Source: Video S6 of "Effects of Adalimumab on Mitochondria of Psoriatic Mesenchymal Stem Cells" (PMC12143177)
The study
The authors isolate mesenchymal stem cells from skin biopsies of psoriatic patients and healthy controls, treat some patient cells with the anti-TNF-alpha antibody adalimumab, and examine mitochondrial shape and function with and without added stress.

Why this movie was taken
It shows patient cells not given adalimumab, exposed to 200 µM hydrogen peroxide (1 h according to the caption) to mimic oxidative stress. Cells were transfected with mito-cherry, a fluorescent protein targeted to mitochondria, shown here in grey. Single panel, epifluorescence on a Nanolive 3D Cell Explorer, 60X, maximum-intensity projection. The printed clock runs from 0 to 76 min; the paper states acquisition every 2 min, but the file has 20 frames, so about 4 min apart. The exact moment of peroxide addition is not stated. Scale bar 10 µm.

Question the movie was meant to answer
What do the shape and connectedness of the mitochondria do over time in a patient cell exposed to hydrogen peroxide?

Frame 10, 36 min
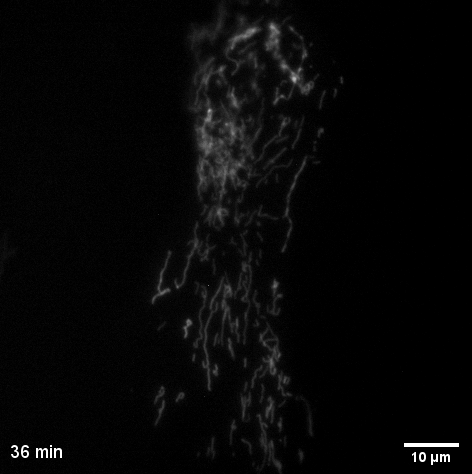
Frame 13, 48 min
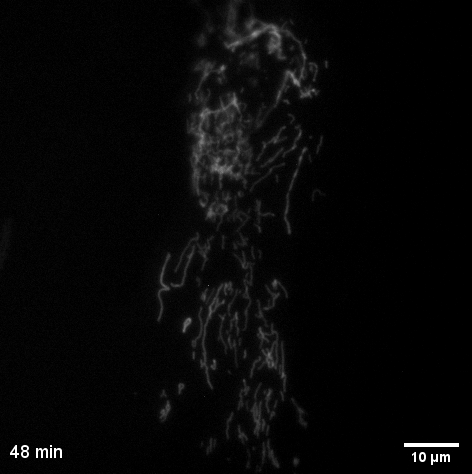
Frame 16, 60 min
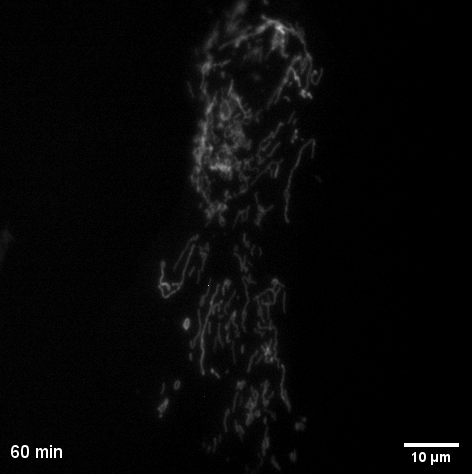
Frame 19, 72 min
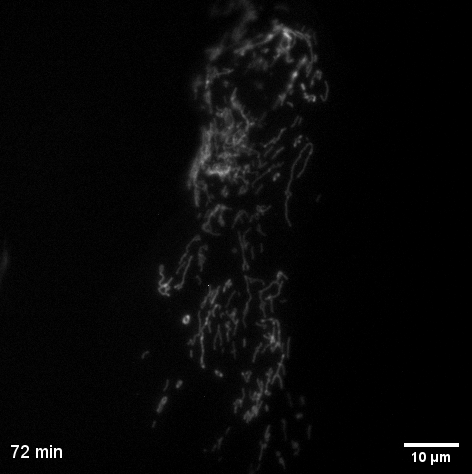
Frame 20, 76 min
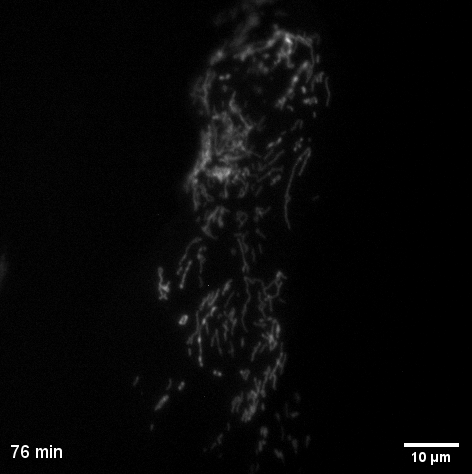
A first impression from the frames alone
Two separate mitochondria bead in the same frame and recover. Seen: both mitochondria are fairly smooth at 48 min. At 52 min the opposite-edge one is a row of discrete bright beads and the long filament carries bright swellings. Both are mostly tubular again by 56-60 min, while many neighbours never bead. Known: mitochondrial pearling can be reversible and can be set off by calcium, osmotic or tension changes. Inference: the near coincidence suggests a brief signal shared across the cytoplasm, such as a calcium or redox pulse, acting on a susceptible subset. Steady peroxide damage would not predict recovery. With 4 min steps, 'together' means only within one interval, and chance or a pulse of imaging light remain rivals.

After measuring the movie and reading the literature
Two mitochondria bead together; only one clearly recovers
In one peroxide-exposed patient cell, two separate thread-like mitochondria shorten and bunch into beads within the same 4-minute step; one smooths out by the next frame, but the other keeps a swelling and beads again later, so a shared trigger is possible but untested.

What is untested comes first: nothing here measures calcium, redox state or potential, there is no light-dose or unstressed control, and sampling is every 4 minutes. The cause cannot be settled from these files.

The event itself is real, once, in one cell. At 48 min the mitochondrion at the left edge is a smooth branched thread; at 52 min it is a chain of bright beads; at 56 min it is a tube again. Intensity variation along it doubles for one frame (CV 0.19, 0.36, 0.21), and bright pieces go from one to six to one. In the same step a long filament nearby swells in places and its lower tip pulls back about 2.5 µm. One traced neighbour stays smooth. Both shorten by about a third while summed signal rises only 10-12%, so label mainly bunches up. Sharpness, drift and display levels are ordinary.

Recovery holds for one of two. The filament keeps a swelling, does not re-extend, and is more beaded at 76 min than at 52 (peak/median 1.61 at 52, 1.26 at 60, 2.18 at 76), when other threads also become uneven. It was repeatedly prone to beading, so meeting one edge event by chance is about one in four, before allowing for selection by eye. A cell-wide bead count is highest at 52 min in one setting but loses its lead in others.

Of five other fluorescence movies, none showed two separate mitochondria beading together in the frames viewed. One, the treated-patient peroxide cell, has a single mitochondrion that beads at 52-56 min and is tubular by 60. The control peroxide cell breaks up instead; the LPS movies were mostly viewed every third frame.

The source paper describes interconnected, stress-resistant mitochondria and low DRP1, and shows only first and last frames of this movie. Published work covers the parts: peroxide causes transient, calcium-dependent constrictions when fission is missing (nearest); DRP1-depleted skin fibroblasts pearl reversibly under red-dye excitation; axonal redox transients bring shortening, pearl-on-string shape and sometimes simultaneous neighbours. Recovery therefore does not argue against steady peroxide.

I favour independent reversible pearling in a stressed cell (about 60%). A shared local pulse stays possible (about 20%; 12% in the full form stated as the novel case).

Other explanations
1. Shared local calcium/redox signal on a susceptible subset, about 20%. For: same interval; both lie on the left of the strip; clustered simultaneous redox events with pearl-on-string shape are known in axons. Against: a nearby hook-shaped filament stays smooth, no robust cell-wide rise, 0 of 5 other movies show a pair, no sensor.
2. Phototoxicity of a red probe as main trigger, about 15% on its own. For: low-DRP1 dermal fibroblasts bead reversibly under red-dye excitation, widefield included; late rise in beading. Against: that work used continuous light and small-molecule dyes, pearls within about 20 s; here frames are minutes apart with a protein label. LPS movies show no clear multi-bead cycle in the frames viewed, which is weak evidence. No light-dose control.
3. Mechanical: release of a transport attachment lets both recoil, about 4%. For: tip retraction. Against: no cytoskeletal view, and no reason for both to release at once.
4. Focus, splice, saturation or overlap artefact, about 1%: frame metrics normal, neighbour unchanged.
The first reader's point that steady peroxide would not predict recovery is weak: peroxide gives transient constrictions in fission-deficient fungal cells.

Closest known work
Nearest: PMC9410301 (opened): H2O2 induces widespread transient mitochondrial constrictions in fission-deficient Aspergillus, prevented by a calcium chelator. Same: peroxide, beads then tube, low fission. Differs: fungus, 5 mM, near-generalised.
PMC11853634 (opened): reversible pearl-necklace mitochondria in DRP1-depleted human dermal fibroblasts from red-dye excitation. Same: skin mesenchymal-type cell, low DRP1, red fluorophore. Differs: dyes, continuous light, no peroxide.
PMC4802380 (opened): in axons, redox transients accompany shortening and re-elongation, long mitochondria become pearl-on-string, neighbours can oxidise simultaneously. Closest to the shared-signal idea. Differs: neurons, 1 Hz sensor imaging.
PMC13627768 (opened): review of frequent reversible pearling, calcium-linked or mechanical.
PMC8942278 (abstract only): shape change on mechanical extraction.
Left as new: only the setting, one psoriatic-patient stem cell, and one coincidence of two mitochondria.

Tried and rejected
Cell-wide burst at 52 min: highest count in the first setting, not robust once the two mitochondria were removed and thresholds changed. Focus/splice/drift/saturation: rejected. Large gain in label: not seen; sums rise 10-12%; filament box sums after f16 fall because neighbours leave the box and cannot be used. A common 52-min event across H2O2 movies: beading also starts at f14 in the treated-patient cell, which counts mildly for an experimental event, but its bead count has no peak there and the control cell breaks up from about f7; left as probable coincidence. Traces used hand-placed waypoints and endpoints vary between frames. No randomised test of pairwise synchrony was run; only the rough onset estimate is given.

